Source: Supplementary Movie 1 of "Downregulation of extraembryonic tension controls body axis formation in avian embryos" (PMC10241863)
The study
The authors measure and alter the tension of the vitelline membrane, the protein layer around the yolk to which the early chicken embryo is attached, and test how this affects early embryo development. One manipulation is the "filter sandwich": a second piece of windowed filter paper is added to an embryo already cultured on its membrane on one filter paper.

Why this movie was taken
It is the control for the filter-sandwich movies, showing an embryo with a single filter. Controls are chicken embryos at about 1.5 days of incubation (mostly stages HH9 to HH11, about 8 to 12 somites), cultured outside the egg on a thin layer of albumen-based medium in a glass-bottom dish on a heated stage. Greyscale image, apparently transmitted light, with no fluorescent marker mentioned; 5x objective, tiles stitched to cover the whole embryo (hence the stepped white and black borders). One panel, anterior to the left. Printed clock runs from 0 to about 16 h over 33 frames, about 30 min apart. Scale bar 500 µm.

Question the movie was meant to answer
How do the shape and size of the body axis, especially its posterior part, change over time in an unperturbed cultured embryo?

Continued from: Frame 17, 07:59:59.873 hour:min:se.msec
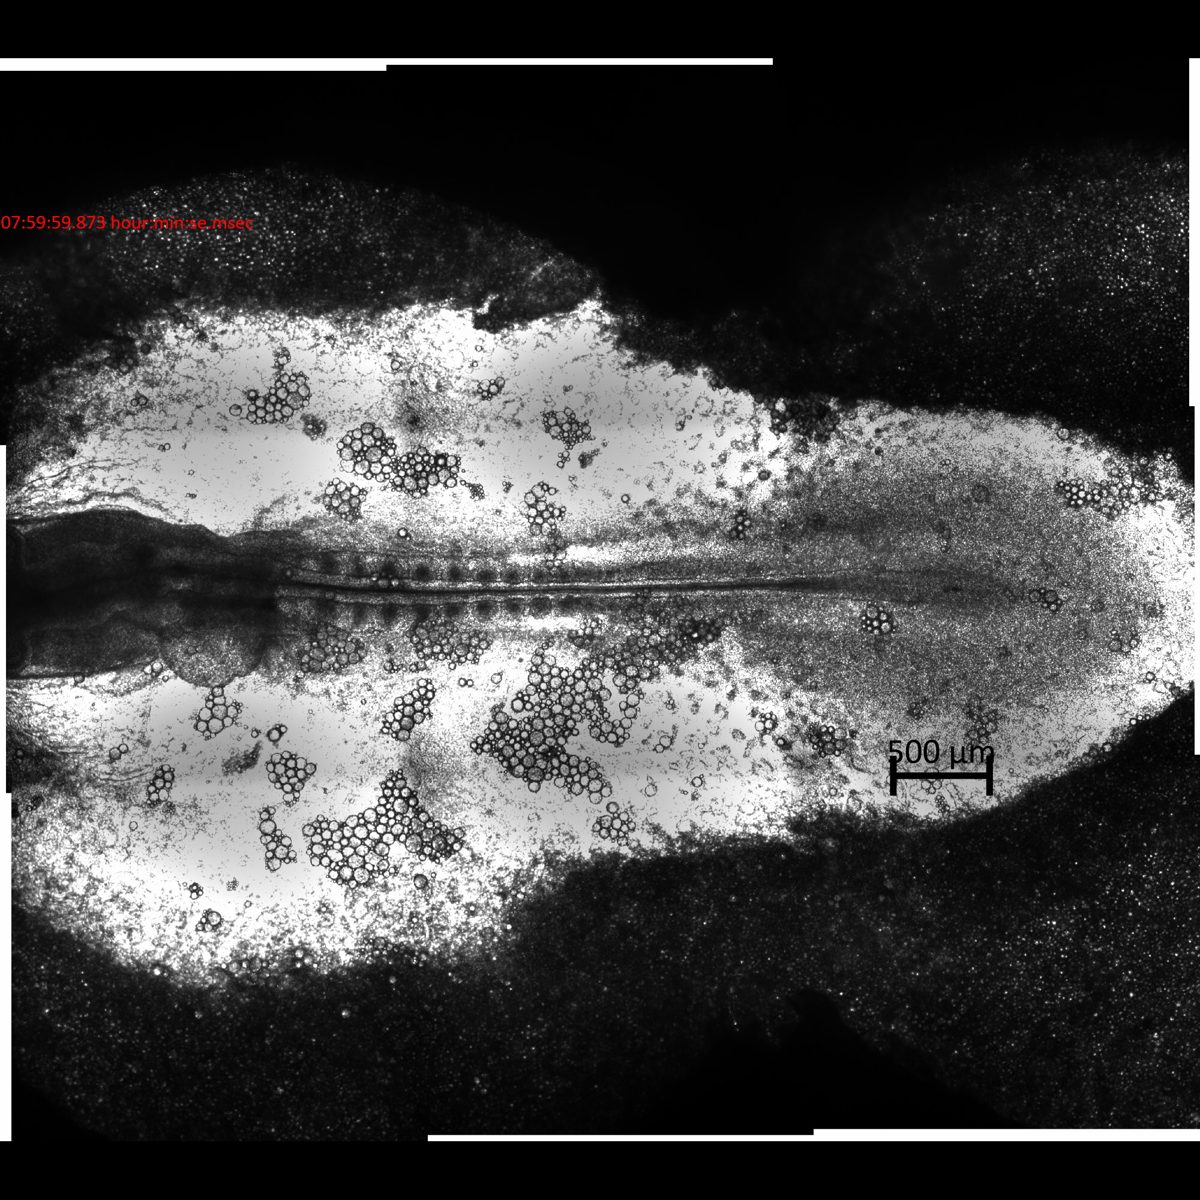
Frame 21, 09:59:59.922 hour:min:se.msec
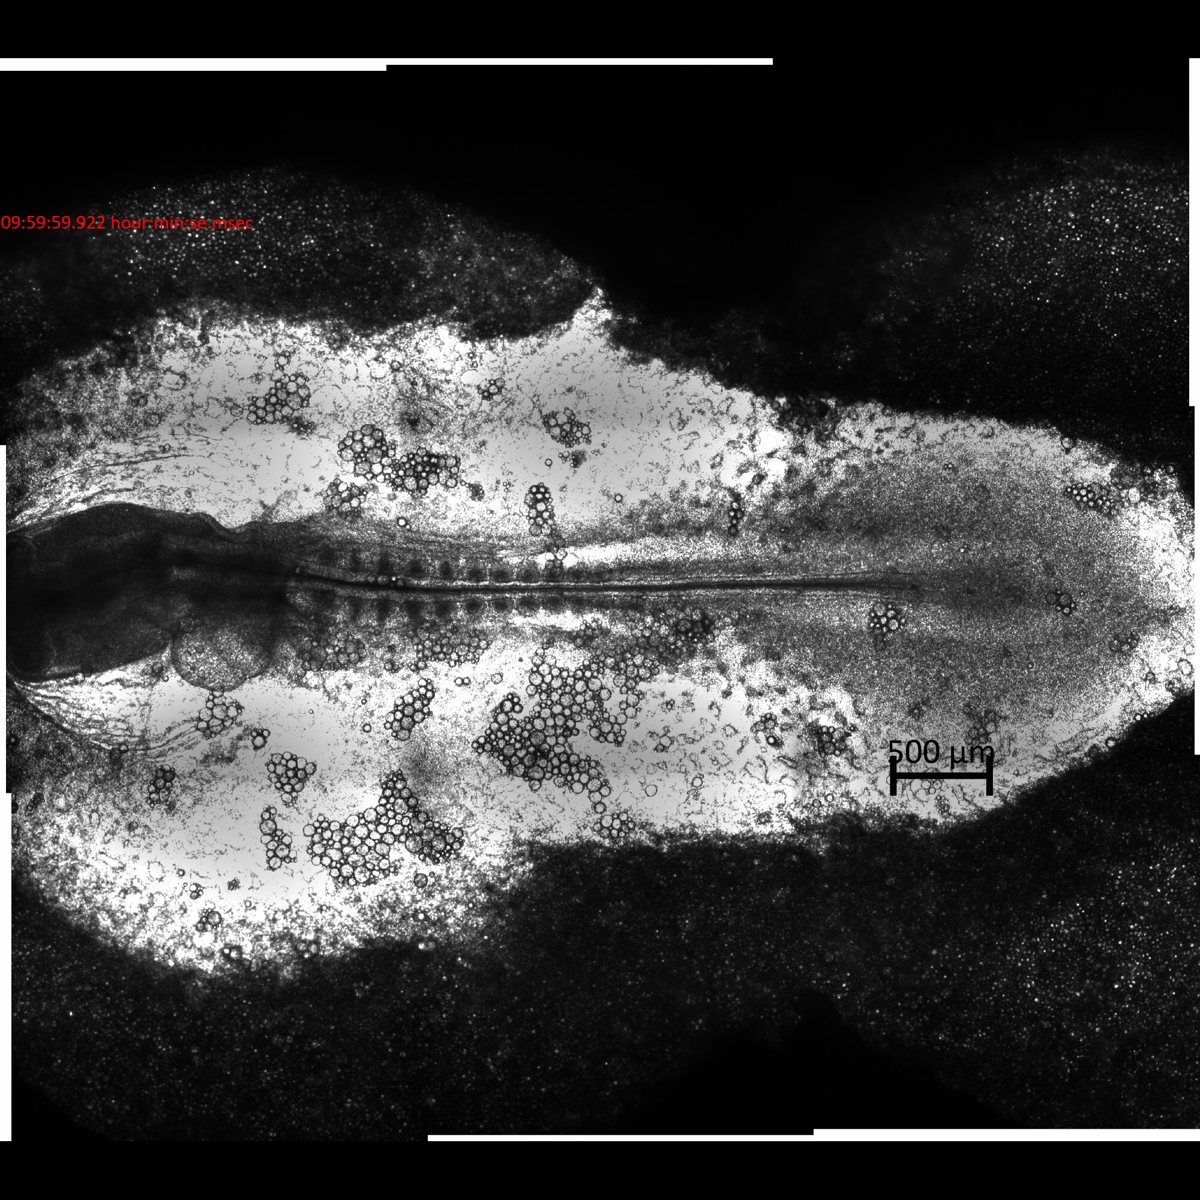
The embryo is now closing its posterior neural plate quickly while its front begins to bend and compact. Posteriorly, the neural folds meet along a thin midline groove reaching about 250 µm farther tailward, although the tissue beside it moves back only 10 to 50 µm, so closure accounts for most of the advance. Droplets near the tail move back about as far as the tissue around them, and those farther forward less, which supports stretch rather than drift.

The foregut edge creeps tailward by about 40 µm while the frontmost somites stay nearly in place. This fits the anterior intestinal portal moving back as the ventral body folds join and enclose more gut. The probable heart sac moves back with it and gains a faint oblique band, perhaps a bend or wall of the tube, but bulges little farther. The head shifts tailward by 30 to 80 µm and the neck bows away from the heart-bearing flank, while somites in the middle of the row move headward by about 50 µm. Neck and anterior trunk therefore shorten as the rear extends.

Wrinkles spread farther beside the head. The area opaca border edges inward mainly beside the trunk. About eleven to twelve somites are present.

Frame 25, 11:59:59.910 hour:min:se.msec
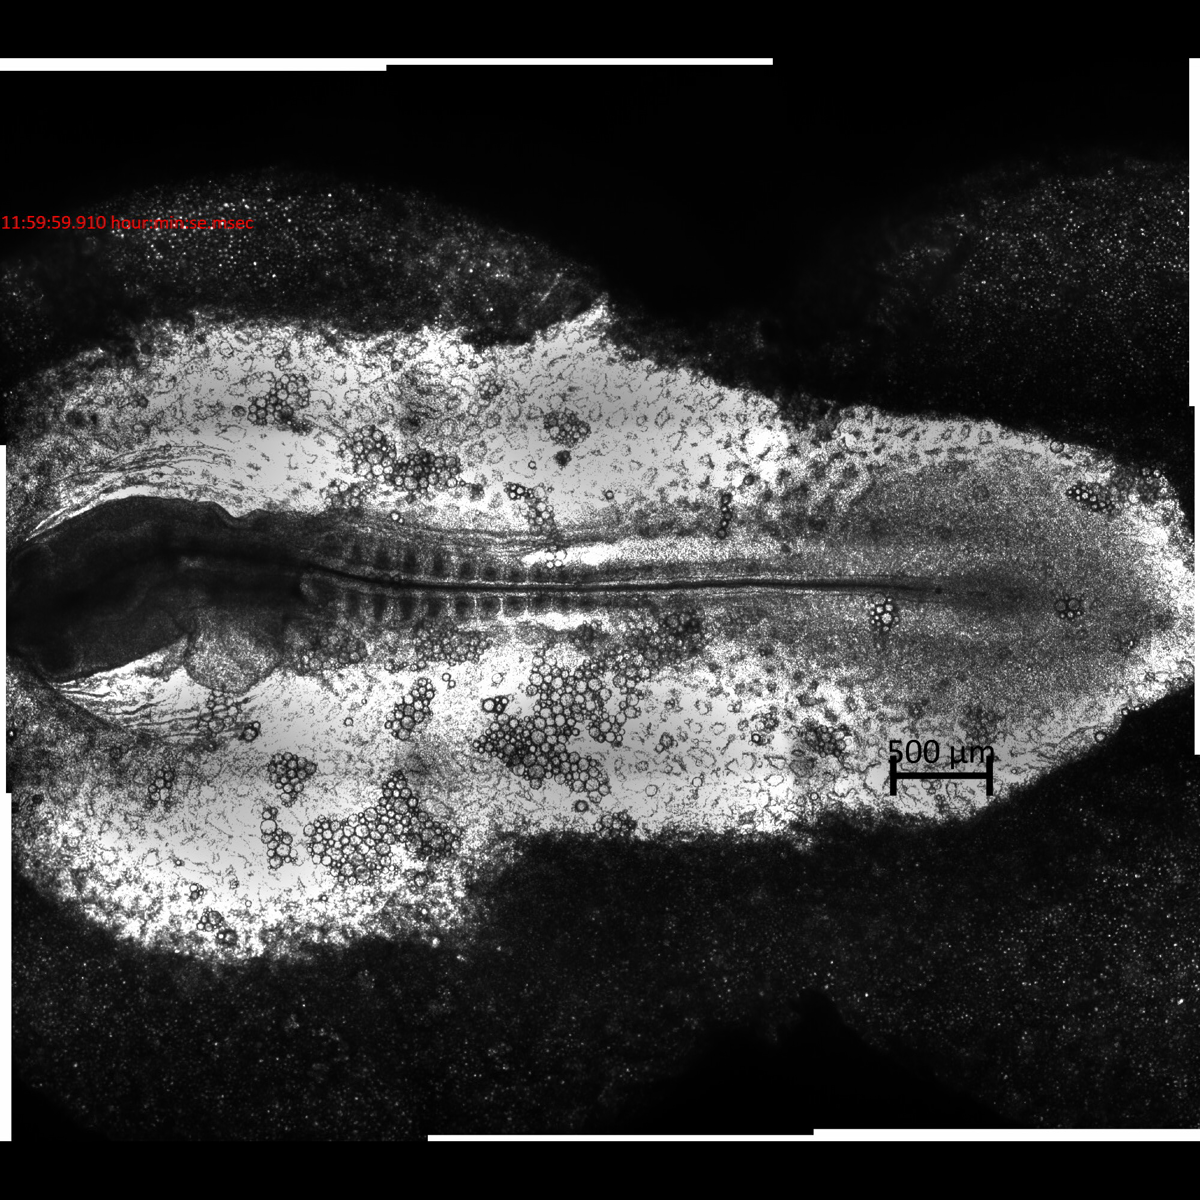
The embryo keeps enclosing foregut and closing its tail neural plate, while its extraembryonic tissue may be organising vessels. The foregut edge moves another 60 to 70 µm tailward against nearly fixed front somites, and the probable heart sac travels with it without clearly enlarging. A sharper notch now separates heart from head, and a small pouch appears behind the heart, possibly a vein root entering it. The head shifts 50 to 100 µm tailward and grows darker, consistent with thickening and folding, as wrinkles keep fanning into the adjoining sheet. Somites in the middle and rear of the row move about 75 µm headward, so the row becomes more tightly packed and the front of the trunk curves more.

Posteriorly, the midline groove extends roughly 150 µm tailward while the tissue and droplets beside it stay put or slip slightly headward; only tissue nearer the tail tip still moves back, by about 20 µm. The rear axis therefore lengthens mostly because the trunk draws away from it.

In the area pellucida, thin ring-like outlines form a denser mesh, and clumps beside the tail look more regularly spaced. Angioblasts linking into a vascular plexus would fit, though focus could contribute. About twelve to thirteen somites are present.

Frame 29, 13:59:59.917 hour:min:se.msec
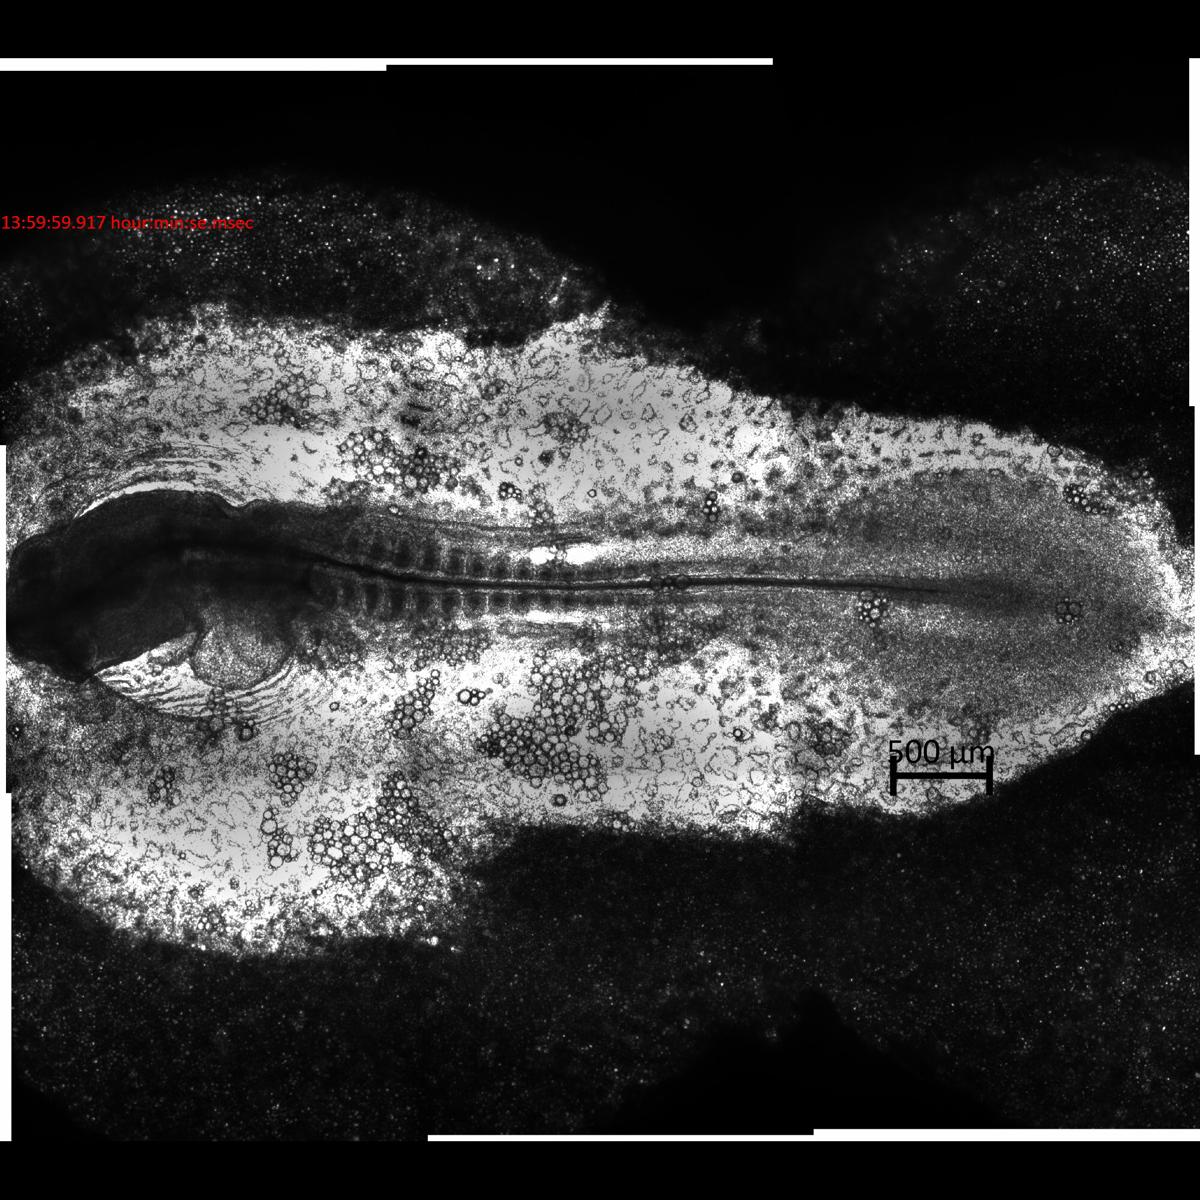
The front of the head is now reshaping. Its end becomes more distinctly rounded, with blunt bulges on both sides that are probably optic vesicles, and shifts back by about 50 µm. The pale gap along the heart-bearing flank closes from the front, its forward corner moving tailward by roughly 200 µm. This gap is probably the thin, mesoderm-free proamnion; in other chick embryos the head sinks into it as the anterior amnion fold forms (PMC3960272), though head bending or turning could contribute. The foregut edge creeps another 50 to 70 µm tailward, so foregut enclosure continues. The probable heart sac becomes rounder, with a sharper, darker wall, but bulges little farther. Wrinkles now curve around its rear, suggesting tension in the adjoining sheet.

The posterior body now slides headward together with the trunk: somites behind the front few by about 70 to 80 µm, tissue at the groove's end and its droplet cluster by about 60 µm, the tail tip by 10 µm or less. The groove's end, almost fixed in place, therefore still gains about 100 µm on the middle somites, less than half its recent rate. Elongation slows but does not stop. Clumps beside the tail mesoderm look more elongated and connected, supporting early vessel assembly.

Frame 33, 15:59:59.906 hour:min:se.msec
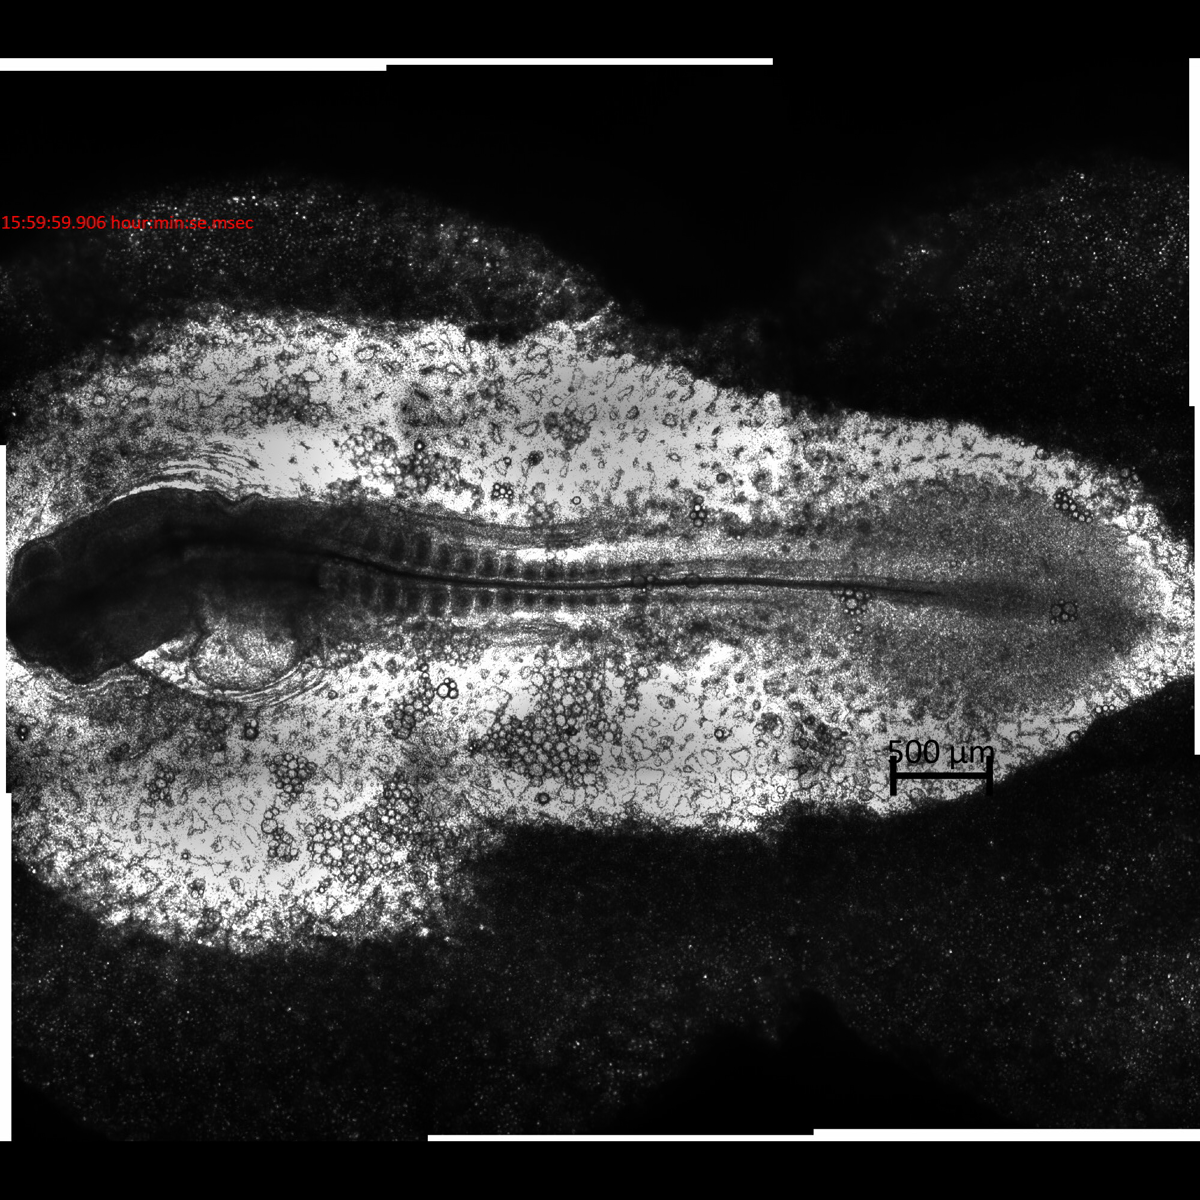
The head is being enclosed as its sense organs take shape. The forward corner of the pale gap beside the heart retreats steadily by about another 200 µm, and a grey sheet replaces it. Blunt bulges stand out at the front, one with a curved inner outline that is probably an optic vesicle. The steady edge fits an advancing amniotic fold or the head sinking into the proamnion, which can look alike (PMC3960272), although head turning could contribute. The foregut edge gains about 60 µm on the somites, the frontmost of which grow dim under thickening tissue. The probable heart sac looks paler and better defined but hardly larger.

Trunk and tail slide headward again, by about 80 µm at the rear somites and 20 to 40 µm near the tail tip. Droplets near the groove's end move about 60 µm headward, together with the axial tissue beneath them. The groove still gains about 70 µm on the middle somites, so extension is slower but continuing. The somite row is tighter, and about fifteen to sixteen somites are present. The mesoderm field draws in slightly from both flanks and its midline darkens, probably progenitors condensing toward a tail bud. Pale slits beside the trunk partly fill in, perhaps as lateral mesoderm thickens or folds.

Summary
The embryo builds its body from head to tail: tail-region progenitors probably supply new tissue while existing tissue converges and folds. At 0 h, head, foregut and eight or nine somite pairs were organised, but the posterior neural plate was open and its mesoderm broad. After an early, uneven headward shift, tail tissue moved tailward from about 1 to 10 h, while from 2 h the somite row slid headward, so the axis lengthened from both ends. The neural folds met as a narrow groove, fastest from 8 to 12 h. From about 12 h the groove region slid headward behind the faster-moving trunk, and elongation slowed. Mesoderm drew inward, and its midline darkened by 16 h, probably as a tail bud began to condense. Somites rose to about fifteen or sixteen, roughly one every 2 to 2.5 h, slower than the published 90 minutes (PMC11025740).

In front, the probable heart sac bulged from one flank from about 2 h, fitting looping. Front somites and foregut edge approached each other steadily from 2 h, first by somites moving headward, later by the edge creeping tailward as body folds probably enclosed more gut. The head narrowed, then shifted back and showed rounded bulges, probably optic vesicles, from 12 to 14 h. Ring-like outlines, probably of early vessels, spread through the area pellucida from about 8 h.

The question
The posterior axis becomes longer, narrower and more closed. From a front somite to the end of the dark midline, it measures about 2.2 mm at 2 h, 2.5 mm at 8 h, 3.0 mm at 12 h and 3.1 mm at 16 h; from a mid-row somite, 1.6, 1.9, 2.4 and 2.6 mm. The difference arises because the same six somites, spanning about 0.9 mm until 8 h, pack into 0.7 mm by 16 h: the trunk shortens as the rear extends. The posterior mesoderm field, whose edge is diffuse, narrows from roughly 1.6 mm at 4 h to 1.3 mm at 8 h and 1.1 mm at 16 h, while the surrounding area pellucida narrows only from about 2.3 to 2.1 mm.

The movie answers partly. The 2, 8 and 12 h frames show the shape change well, but total length is uncertain because the head was cut off, the groove's end is faint and partly marks neural closure, and the last somites are indistinct. One embryo cannot show variation or the effect of tension.

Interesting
First, the front of the trunk bows sideways while its somites pack together: the bow is about 50 µm at 8 h, 140 µm at 12 h and 210 µm at 16 h, so it begins during elongation, not after it slows. The head moves tailward as the trunk moves headward, so the axis between may be compressed and buckling; head turning, uneven growth or contraction could also act. I am confident of the shortening and bend, but not their cause. Tracking labelled somites in three dimensions and relaxing the attached tissue locally could separate these.

Second, wrinkles spread beside the head and later wrap the heart bulge. They may mark sheets compressed or pulled by folding, including proamnion drawn down by the sinking head (PMC3960272). The wrinkles are clear, their mechanics uncertain. Small cuts with recoil measurements, combined with sections, would test this.

Third, the clumps and outlines in the area pellucida become a mesh of rings between about 6 and 16 h, before any visible blood flow. Angioblasts may be assembling a plexus; I am moderately confident. Staining for VEGFR2, imaging Tie1 reporter quail embryos and inhibiting VEGF signalling would test identity and assembly.

